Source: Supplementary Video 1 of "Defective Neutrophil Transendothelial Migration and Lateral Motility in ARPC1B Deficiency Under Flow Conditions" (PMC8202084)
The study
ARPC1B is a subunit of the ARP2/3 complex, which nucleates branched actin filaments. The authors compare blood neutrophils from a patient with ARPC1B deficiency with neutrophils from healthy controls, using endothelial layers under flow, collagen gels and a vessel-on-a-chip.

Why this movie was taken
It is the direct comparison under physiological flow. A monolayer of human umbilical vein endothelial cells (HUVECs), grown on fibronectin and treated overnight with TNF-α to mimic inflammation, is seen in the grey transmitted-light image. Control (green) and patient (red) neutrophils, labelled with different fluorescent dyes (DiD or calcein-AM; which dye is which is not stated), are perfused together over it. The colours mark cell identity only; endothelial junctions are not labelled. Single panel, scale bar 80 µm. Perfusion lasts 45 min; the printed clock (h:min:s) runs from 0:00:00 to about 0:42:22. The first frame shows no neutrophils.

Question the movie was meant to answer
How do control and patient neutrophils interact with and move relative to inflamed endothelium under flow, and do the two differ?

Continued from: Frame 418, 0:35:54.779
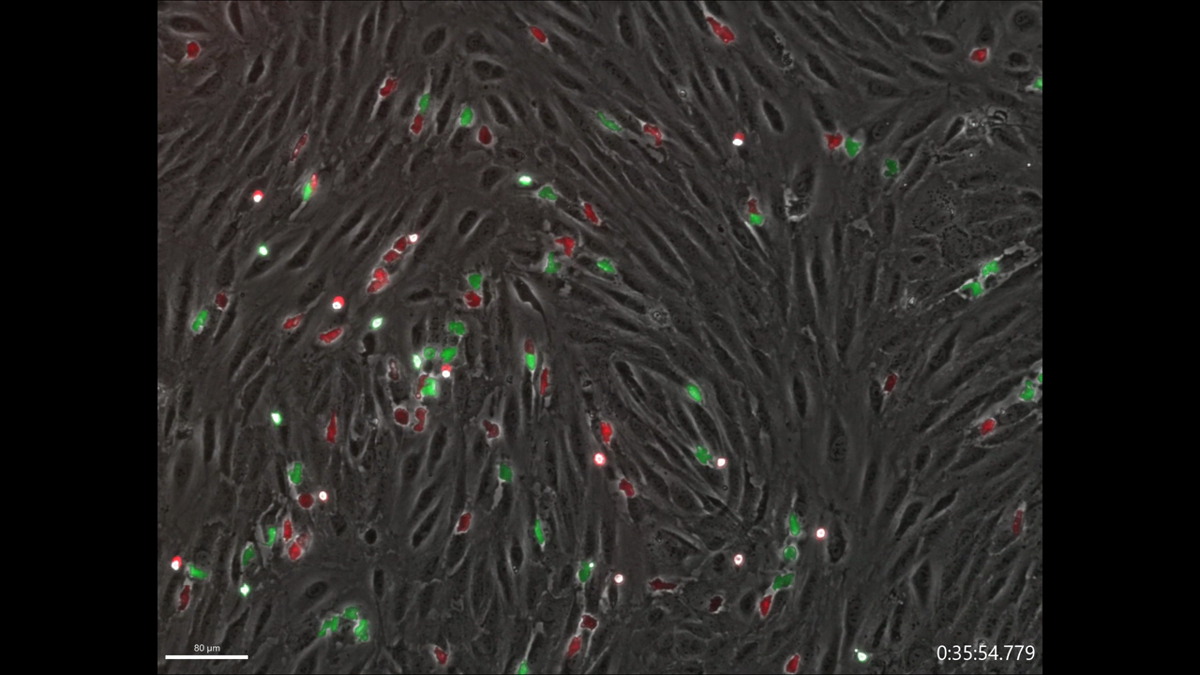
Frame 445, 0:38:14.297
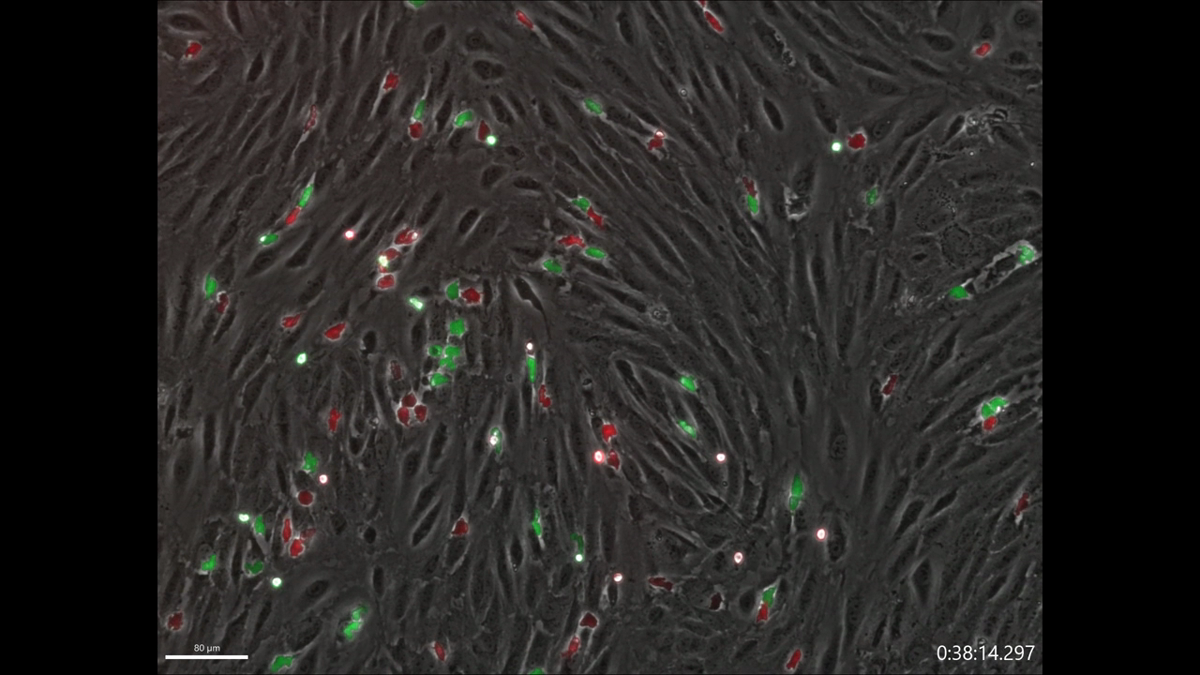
Compact, bright controls continue downstream, every one the same way, so flow probably contributes much of their movement. Five moved about 50–70 µm in 140 s. Their pace was individual: one left of centre kept near 10 µm every 20 s, while another began at about 4 µm and gradually reached 12 µm. That suggests bonds loosening cell by cell rather than a shared surge of shear. Five round patient cells stayed pinned under the same flow, while another shifted about 17 µm, mostly over the last minute.

One creeping control lodged in the patient chain. Another at upper left, nearly stationary, was passing back the other way: by 37:53 it had a dark front with the bright body drawn into a bead, so a cell on top can probably re-enter.

At upper left, a dark patient cell slid past its control partner and crawled about 43 µm upstream, roughly 18 µm/min, which drag cannot explain; it retains effective protrusion. Other dark patient cells mostly moved little, typically 6 µm against 16 µm for controls. One near the centre probably rounded up by 37:27 beside an approaching control, so reversal is not confined to controls.

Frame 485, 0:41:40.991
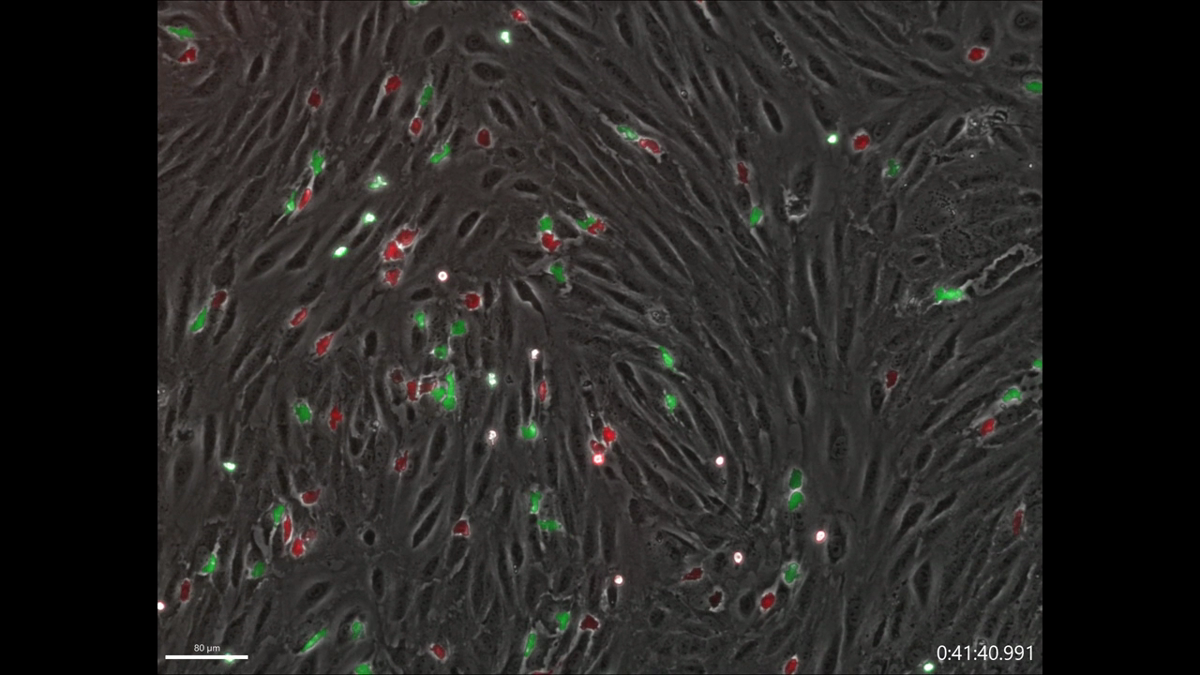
Loosely bonded controls on the luminal surface continue downstream while adhesion pins most round patient cells. Several compact controls moved about 80–110 µm in 207 s, roughly 0.5 µm/s, too slow for ordinary selectin rolling. The control lodged in the patient chain had only paused: it left by 39:21 and briefly stretched thin, and another followed through. Six round patient cells shifted under 10 µm under the same flow, so low mobility is not weak adhesion.

One right-hand control beside a patient cell makes the probable round trip. Bright at 38:14, it was a broad, dark cell by 38:56; a bright bead appeared at its edge at 40:18, and by 40:39 it was wholly bright and compact again, close to where it had gone in. It then began to creep downstream, as expected of a cell that had dipped under the endothelium and come back out.

Branched-actin crawling by dark cells still favours controls. One travelled about 60 µm upstream, and another crawled roughly 70 µm along a HUVEC border to join a control. Most dark patient cells moved little, but one left its trio and crawled nearly 50 µm upstream, showing retained protrusion. ARPC1B loss thus makes sustained crawling rarer, not impossible. Partners again met and separated.

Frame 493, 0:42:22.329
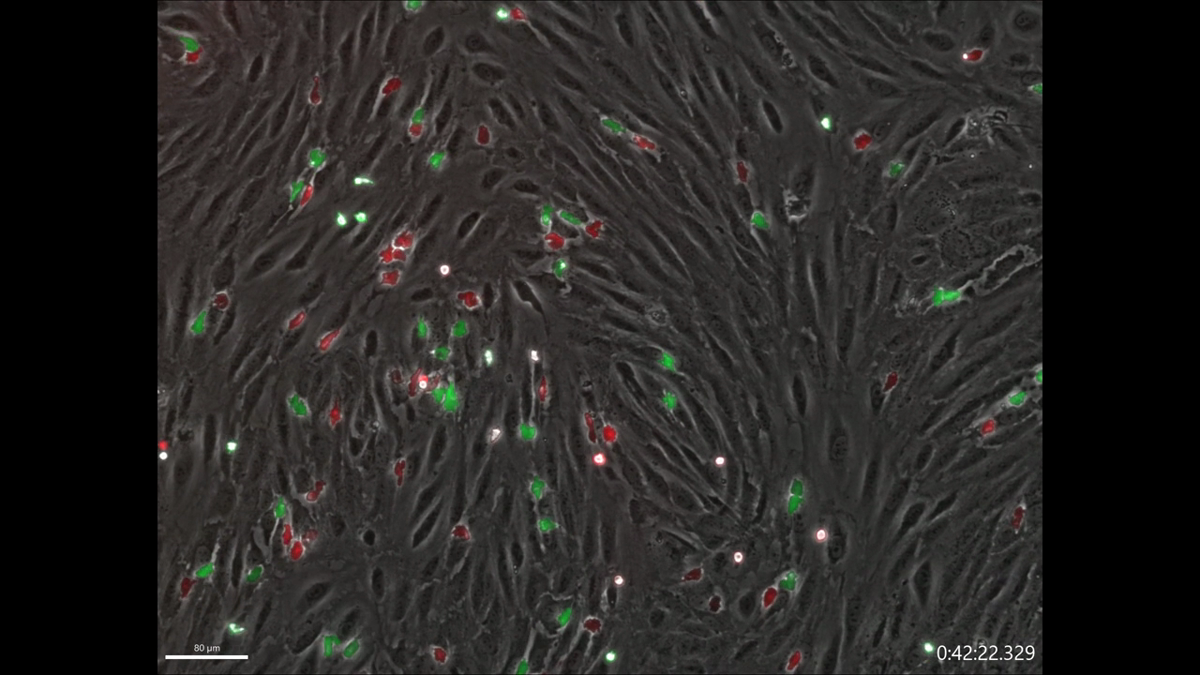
Downstream slipping, stable adhesion and active crawling still separate the cells as the recording ends. Several compact controls shifted about 16–32 µm downstream in 41 s, while seven round patient cells stayed within about 5 µm. Two compact controls at left advanced little, so even this group moves unevenly.

Rolling continues: a round patient cell appeared downstream on the patient chain, perhaps the one seen about 190 µm upstream some 21 s earlier. That would mean about 9 µm/s, but only one view shows it there.

Dark controls still crawled 15–25 µm, several upstream; nearly all dark patient cells moved under 10 µm, though one pair member elongated.

Across the movie, patient cells roll, arrest and mostly turn dark and flat, to near parity at about 40 cells each. This change probably marks passage under the HUVECs, because the bright body shrinks to a bead and vanishes, and the dark cells then crawl with or against flow alike. ARPC1B loss mainly delays crossing, leaves a few firmly attached cells that did not cross while watched, and roughly halves crawling beneath the endothelium. Without junction labels or depth, crossing remains an inference, though a well-supported one.

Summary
Inflamed endothelium captured flowing neutrophils from about 3:26 and held roughly a hundred by 5:04. Both genotypes rolled, probably on selectins, and then arrested, probably through integrins. One control had turned from round and bright to flat and dark by 4:49, and about twenty, half of those present, by 10:30, when most patient cells were still round. Patient cells caught up in number by about 13:15, and about 40 of each were dark from 20:00 onward.

This change probably marks transendothelial migration. Cells of this kind are scored as above the endothelium when bright and round and below it when dark and spread (PMC10503216, PMC7888707). Here the bright body shrank to a bead and vanished, round cells passed over dark ones, and dark cells crawled with or against flow, while late compact bright ones moved only downstream. Dark controls crawled at a median net speed of about 7 µm/min over two minutes, patient cells about 3. Round cells became scarce by 30:49, although small rolling waves still arrived.

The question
The movie answers largely. Patient neutrophils roll and arrest firmly, so capture and adhesion survive ARPC1B loss. Crossing is slower: among cells that settled, half of the controls turned dark within about 2.5 min and half of the patient cells within about 6 min. At 17:18 over three quarters of controls present were dark, but under half of patient cells; from about 21:20 both were near four in five. Some patient cells stayed round to the end. Beneath the endothelium the defect is clearest: about a quarter of tracked dark controls reached 20 µm/min over two minutes, but only three of 68 patient tracks. Branched actin thus seems partly dispensable for crossing but important for crawling afterwards. In the companion collagen gel, controls leave tracks and patient cells do not, which fits this. Crossing is inferred, because junctions and depth are not shown. Uneven arrival, unknown input ratio, automated counts and a single patient–control pairing limit the comparison; dye effects are not excluded.

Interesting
*Pinned round patient cells.* Three patient cells could be followed round and bright at nearly the same sites for 36–38 min, visible at 10:30, 17:18, 30:49 and 42:22; no control clearly did this. Adhesion may persist while entry fails, or these cells may be damaged. Active-β2-integrin and F-actin imaging, plus viability dye, would test this.

*Late compact controls.* From 26:47, some dark controls became bright and compact again and moved downstream at about 0.2–0.5 µm/s. In several, a bright bead grew as the dark body vanished, the mirror image of crossing; one right-hand control apparently went under and came back between 38:14 and 40:39. Re-emergence is therefore probable, rounding on top possible. Confocal imaging with labelled VE-cadherin, alongside myosin inhibition, would separate these.

*Mixed-genotype pairs.* Controls and patient cells often touched, as at 30:49 and 42:22, and some travelled together before separating. Shared exit sites are likely, since adhered neutrophils can prime hotspots for later ones (PMC10407253); HUVEC borders or LTB4 are alternatives. Contact is certain, attraction doubtful. Comparing pairing with randomized tracks, then blocking BLT1, would test it.

